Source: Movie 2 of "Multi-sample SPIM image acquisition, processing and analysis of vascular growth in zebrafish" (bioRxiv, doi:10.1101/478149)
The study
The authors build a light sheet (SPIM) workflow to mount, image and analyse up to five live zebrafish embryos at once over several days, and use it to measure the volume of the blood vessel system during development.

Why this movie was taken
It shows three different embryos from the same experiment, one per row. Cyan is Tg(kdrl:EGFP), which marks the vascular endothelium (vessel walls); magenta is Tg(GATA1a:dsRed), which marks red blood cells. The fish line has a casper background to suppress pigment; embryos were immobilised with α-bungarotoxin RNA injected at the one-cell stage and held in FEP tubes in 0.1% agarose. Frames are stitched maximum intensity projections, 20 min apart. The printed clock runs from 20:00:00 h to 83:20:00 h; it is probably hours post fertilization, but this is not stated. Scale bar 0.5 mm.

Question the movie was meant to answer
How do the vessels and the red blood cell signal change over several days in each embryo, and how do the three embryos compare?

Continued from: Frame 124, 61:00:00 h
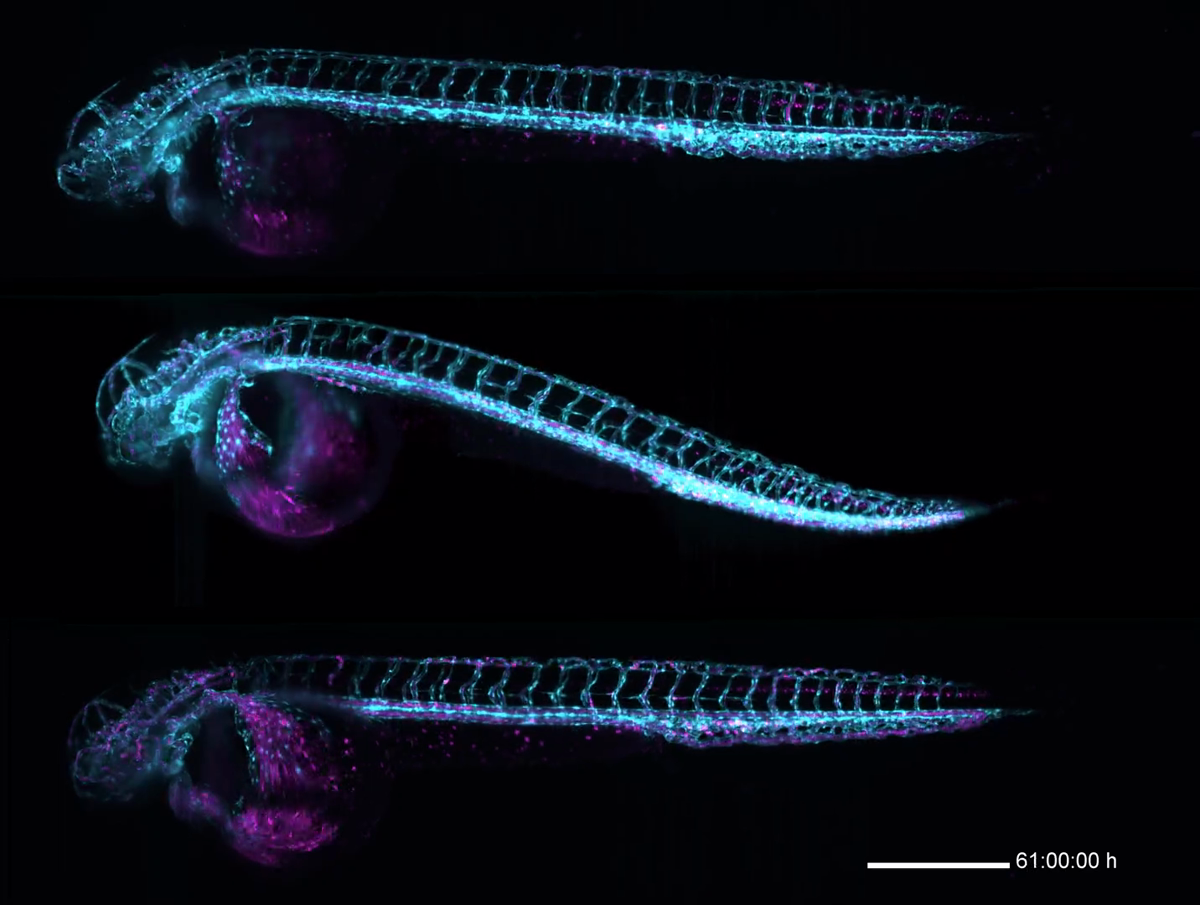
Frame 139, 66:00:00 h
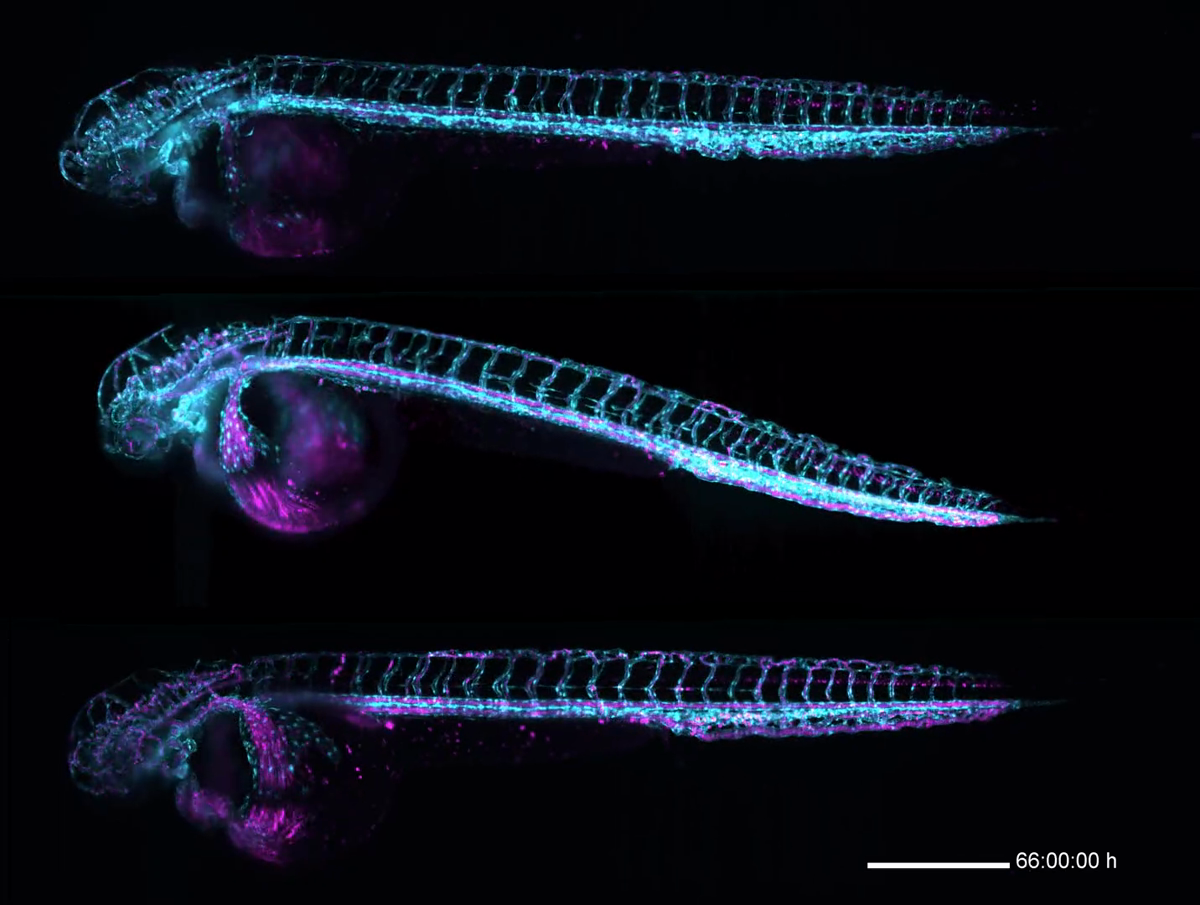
Red cells are now taking a narrower path over the yolk while blood reaches more of the segmental network. In the third embryo, the broad red cell stream contracts between about 61 and 64 h to roughly half its width and stays a tight band near the front of the yolk. The kdrl-positive sheet does not shrink with it: endothelial cells remain spread behind the band in undiminished number, so the blood's path narrows before the wall does. In zebrafish the common cardinal vein shrinks at about this stage as its endothelial cells are redistributed, and withdrawal of flow from the rear of the sheet may come first. The first embryo's fan also thins to a sparse strip.

The second embryo begins to follow the third in perfusion: GATA1a signal recurs along its dorsal anastomotic vessel in the anterior tail from about 63 h and strengthens in its hindbrain and caudal vessels. Its tail straightens further, which may ease flow, though better viewing angle could contribute. In the third, signal increasingly outlines the plexus's ventral margin, probably a preferred drainage channel.

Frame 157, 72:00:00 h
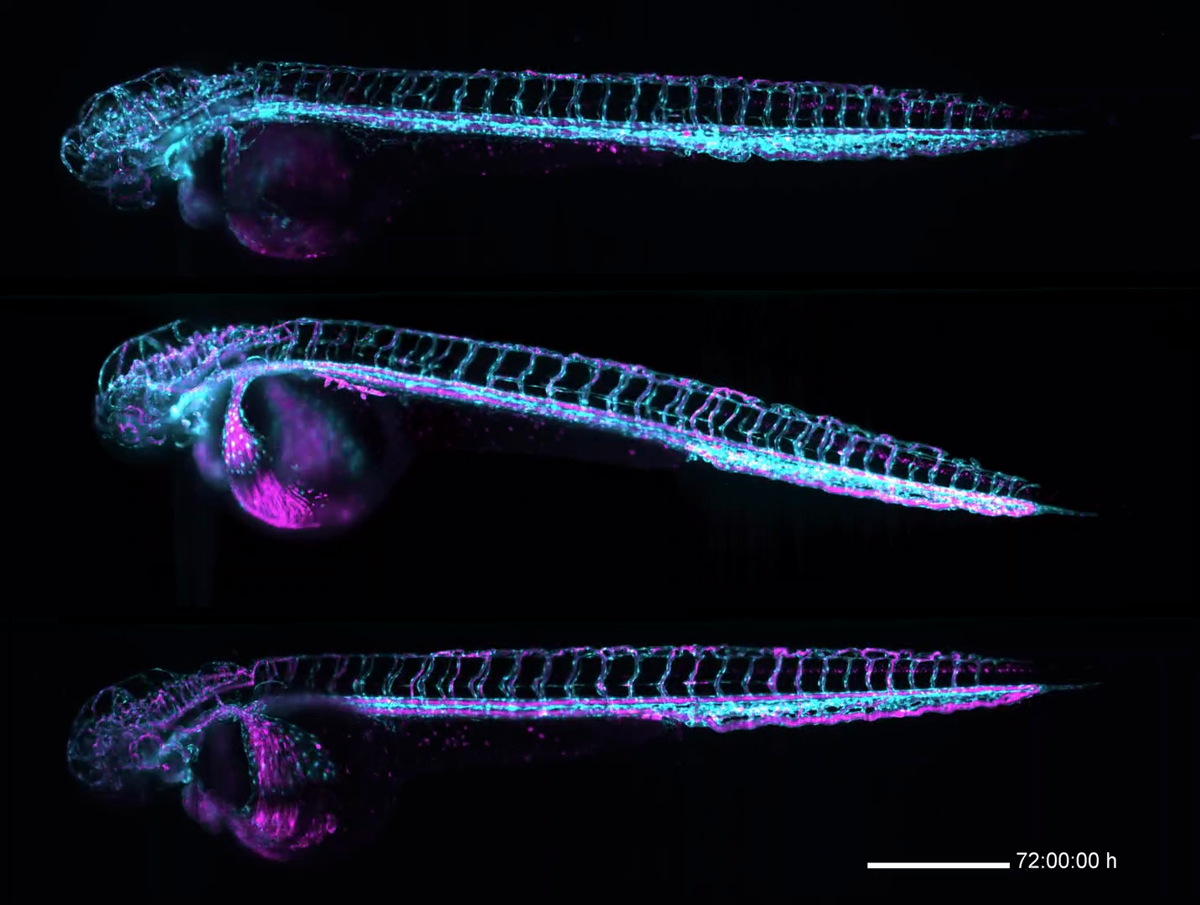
Blood is now settling into defined channels and reaching a new vascular bed. In the third embryo, GATA1a signal fills an increasingly continuous channel along the caudal plexus's ventral margin, and another along its dorsal side, probably the caudal vein and artery. The mesh between them carries less. In zebrafish, the caudal vein is remodelled from ventral capillaries of this plexus as loops are lost and flow diverges between branches (PMC8318303), so this supports the drainage route proposed earlier. Filled segmental vessels vary from hour to hour, but signal in the dorsal anastomotic vessel strengthens, and it also appears in the first embryo's.

In the second embryo, a comb of GATA1a-filled branches appears below the anterior trunk at about 69 to 70 h and persists. Its place over the dorsal yolk fits newly perfused subintestinal vessels, which will supply the gut.

The yolk return changes little. The third embryo's red cell band stays near its contracted width, with only brief spillovers onto the endothelial sheet behind it, and the second's holds about the same width. All three tails lengthen, and the second's straightens further.

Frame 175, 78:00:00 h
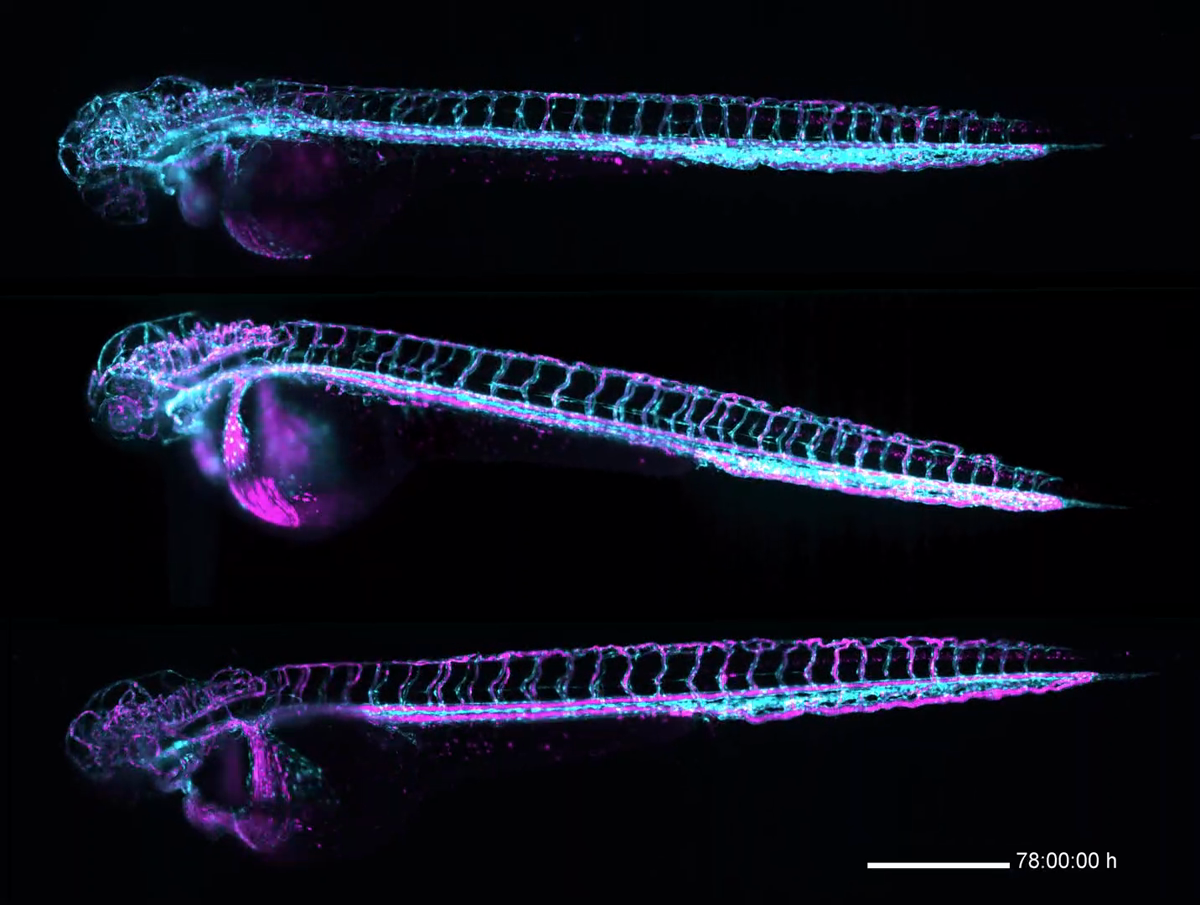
GATA1a signal now spreads through more of each embryo's network, while the blood's route over the yolk tightens late in the interval. In the third embryo, signal builds gradually in more segmental vessels, including anterior ones, and in much of the dorsal anastomotic vessel. At 78 h trunk signal then jumps by about a fifth within one frame, just as the tail flicks upward, so that last step probably reflects a changed viewing angle more than new perfusion. The ventral caudal channel stays filled, so the drainage route is holding. The second embryo follows, with more signal in its dorsal tail vessels and a dense comb of hindbrain vessels. The first gains signal along its axial vessels and ventral plexus margin, though more weakly.

The third's red cells spill back over much of the endothelial sheet at about 73 to 76 h, then gather into their narrowest stream yet by 78 h. In the second embryo the endothelial sheet draws in behind its stream, and the first keeps a thin frontal strip. This fits cardinal vein remodelling, but the third's new narrowness also coincides with the shift in posture.

The front of the second embryo's comb dims from about 75 h, while short branches and a stretch farther back stay filled, so blood has probably been redistributed within this bed. All three tails lengthen.

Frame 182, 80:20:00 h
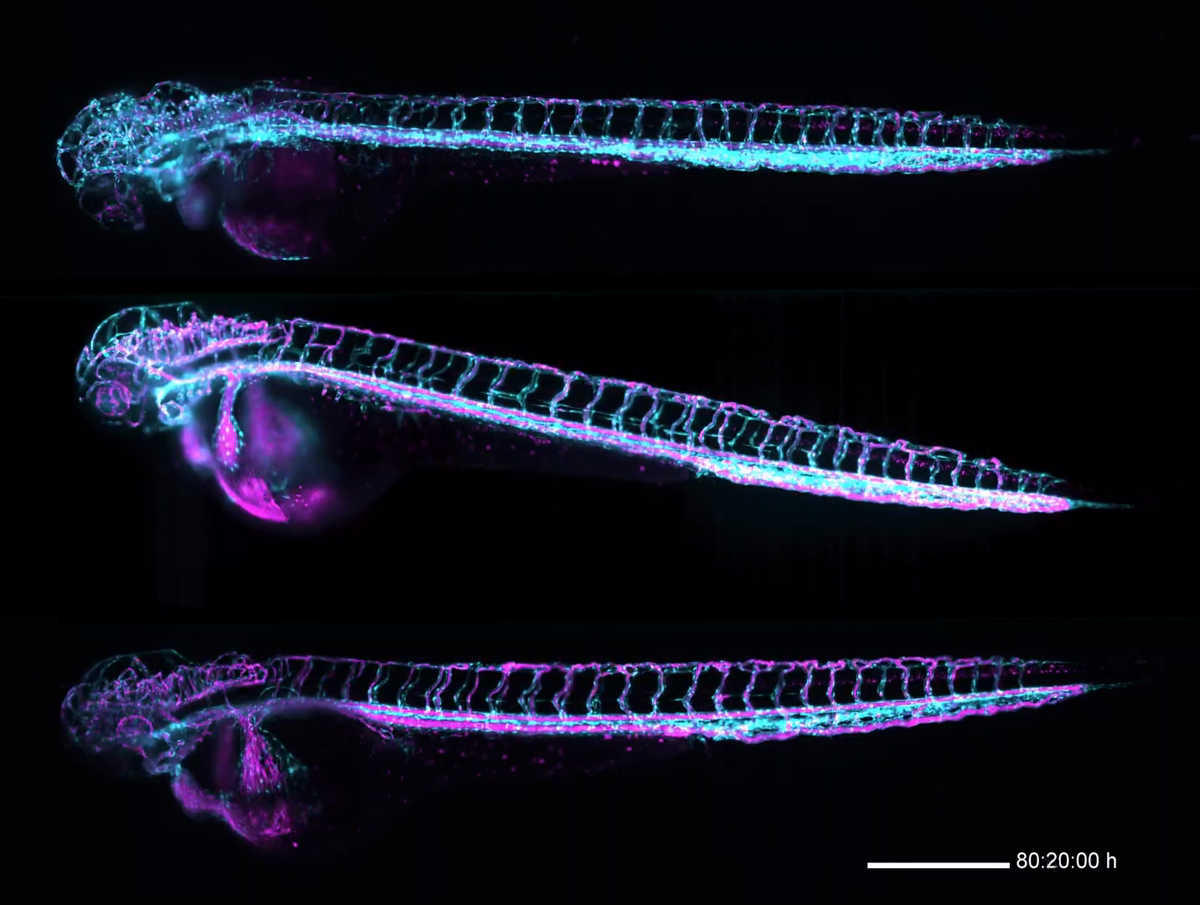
The embryos are now mainly maintaining a perfused network, with little new vessel growth visible. The second and third keep GATA1a signal in the dorsal anastomotic vessel, many segmental vessels and the ventral caudal channel. Which segmental vessels are filled still varies, so blood is probably being redistributed among open vessels. The first remains less filled.

The yolk return takes a different form in each embryo. In the second, the upper part of the red cell stream thins to a slender stalk, consistent with cardinal vein remodelling. In the third, the stream stays narrow above and splays only lower down, into a small fan bordered by kdrl-positive cells; it does not regain its earlier breadth. The first's frontal strip loses red cell signal but keeps some endothelium.

Below the second's anterior trunk, short GATA1a-positive branches hang from a kdrl-positive network, and small loops occupy the same place in the third, probably subintestinal vessels. Both embryos shift position over these hours, so their sudden clarity may be partly a matter of angle. The third's raised tail sinks steadily back over about two hours, supporting posture over growth.

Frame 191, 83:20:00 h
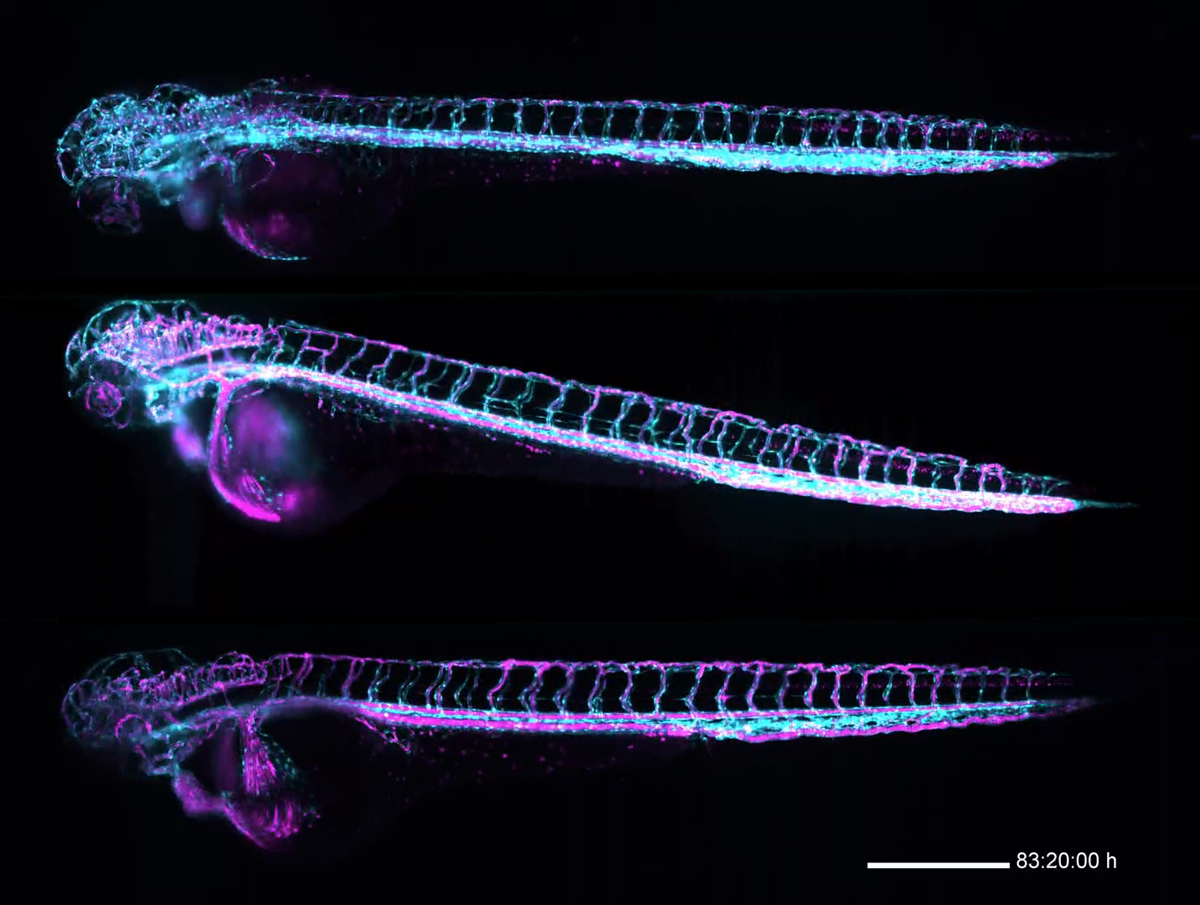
The embryos are holding a stable, perfused network while the venous return keeps changing shape. In the second embryo, the stalk and lower patch of red cells become one smooth, curved stream along the front of the yolk, mostly by 82 h. This fits a common cardinal vein consolidating into a single channel. Its head shifts forward over the same hours, however, so the slender stalk noted earlier may partly have reflected posture. The third embryo still returns blood through a small fan bordered by kdrl-positive cells, while its dorsal anastomotic vessel stays well filled and its presumed subintestinal loops persist.

In the first embryo, a thin kdrl-positive loop beside the top of the cardinal vein, already outlined at about 78 h, fills with GATA1a signal from about 82 h. Its round shape and place at the shoulder suggest the vessel loop of a pectoral fin receiving its first blood.

By the end, the three share the same segmental and caudal plan but differ in blood filling: the first's GATA1a signal remains weakest, from less perfusion, fewer labelled cells or weaker reporter expression. Display also contributes, since the companion movie of this same embryo shows clearer signal in its trunk vessels. Vessel patterning is therefore more reproducible here than red cell distribution.

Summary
Endothelial sprouting builds the closed network, and the red cells then show which parts carry blood. At 20 h, short intersegmental sprouts rise from the axial vessels, while GATA1a-positive cells lie packed along the posterior axis, probably at their birthplace. By 28 h many sprouts carry forked tips, and by about 36 h they have largely joined into a dorsal longitudinal vessel. Red cells leave the axis at about 27–28 h in the first and third embryos and about 30 h in the second, consistent with the start of circulation. From about 34–36 h endothelial cells descend onto the yolk, probably forming the common cardinal vein around a route already carrying blood; in the third embryo they span the stream by about 52 h. The tails lengthen throughout, fastest before 44 h, and the caudal plexus opens into a mesh. From about 55 h, and more strongly after 61 h, GATA1a signal enters segmental, dorsal and hindbrain vessels. By 72 h it fills defined caudal channels in the third embryo, probably as flow selects preferred routes. By 83:20 h the network is largely stable, while the yolk return still changes shape.

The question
The movie answers this partly. Vessel growth is clear: all three embryos go from separate sprouts (20 h) to the same joined segmental and caudal plan (43:40 h), then lengthen and remodel it (55:40–83:20 h). The second does so despite a folded tail. Red cell signal moves from the posterior axis to the yolk, then into the wider network, but differs between siblings: by 72–83:20 h it is strong in the second and third embryos and weakest in the first, though the companion movie shows this first embryo's trunk vessels more clearly filled. The yolk stream ends as a narrow curve in the second and a small fan in the third. GATA1a signal rises in every embryo throughout, and late steps coincide with shifts in posture. Projections at 20 min intervals therefore cannot separate flow, cell number, reporter strength and angle, and three embryos cannot establish typical variation.

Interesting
The second embryo's tail, folded at 43:40 h, is a shallow curve by 55:40 h and nearly straight by 72 h, untwisting as it goes, with regular vessels throughout. Segmental patterning may tolerate imposed bending; I am fairly confident of the recovery, less of the cause. Bending tails in shaped agarose, then releasing them, would test it.

GATA1a-positive spots form a row between dorsal tail vessels in all three embryos, clearest at 55:40 h. Their fixed level suggests off-target expression or autofluorescence in one tissue, with moderate confidence. Non-transgenic siblings and confocal imaging with tissue markers would distinguish these.

In the third embryo, red cells cover the yolk beyond visible endothelium (43:40 h), and kdrl-positive cells there then more than double by about 52 h. Between 61 and 64 h the blood stream halves in width while the endothelial sheet stays broad. Blood may precede its wall both when the vein forms and when it narrows; I am moderately sure of the first and less of the second. Fast imaging with a membrane marker and angiography, plus reversible slowing of the heart, would test both.

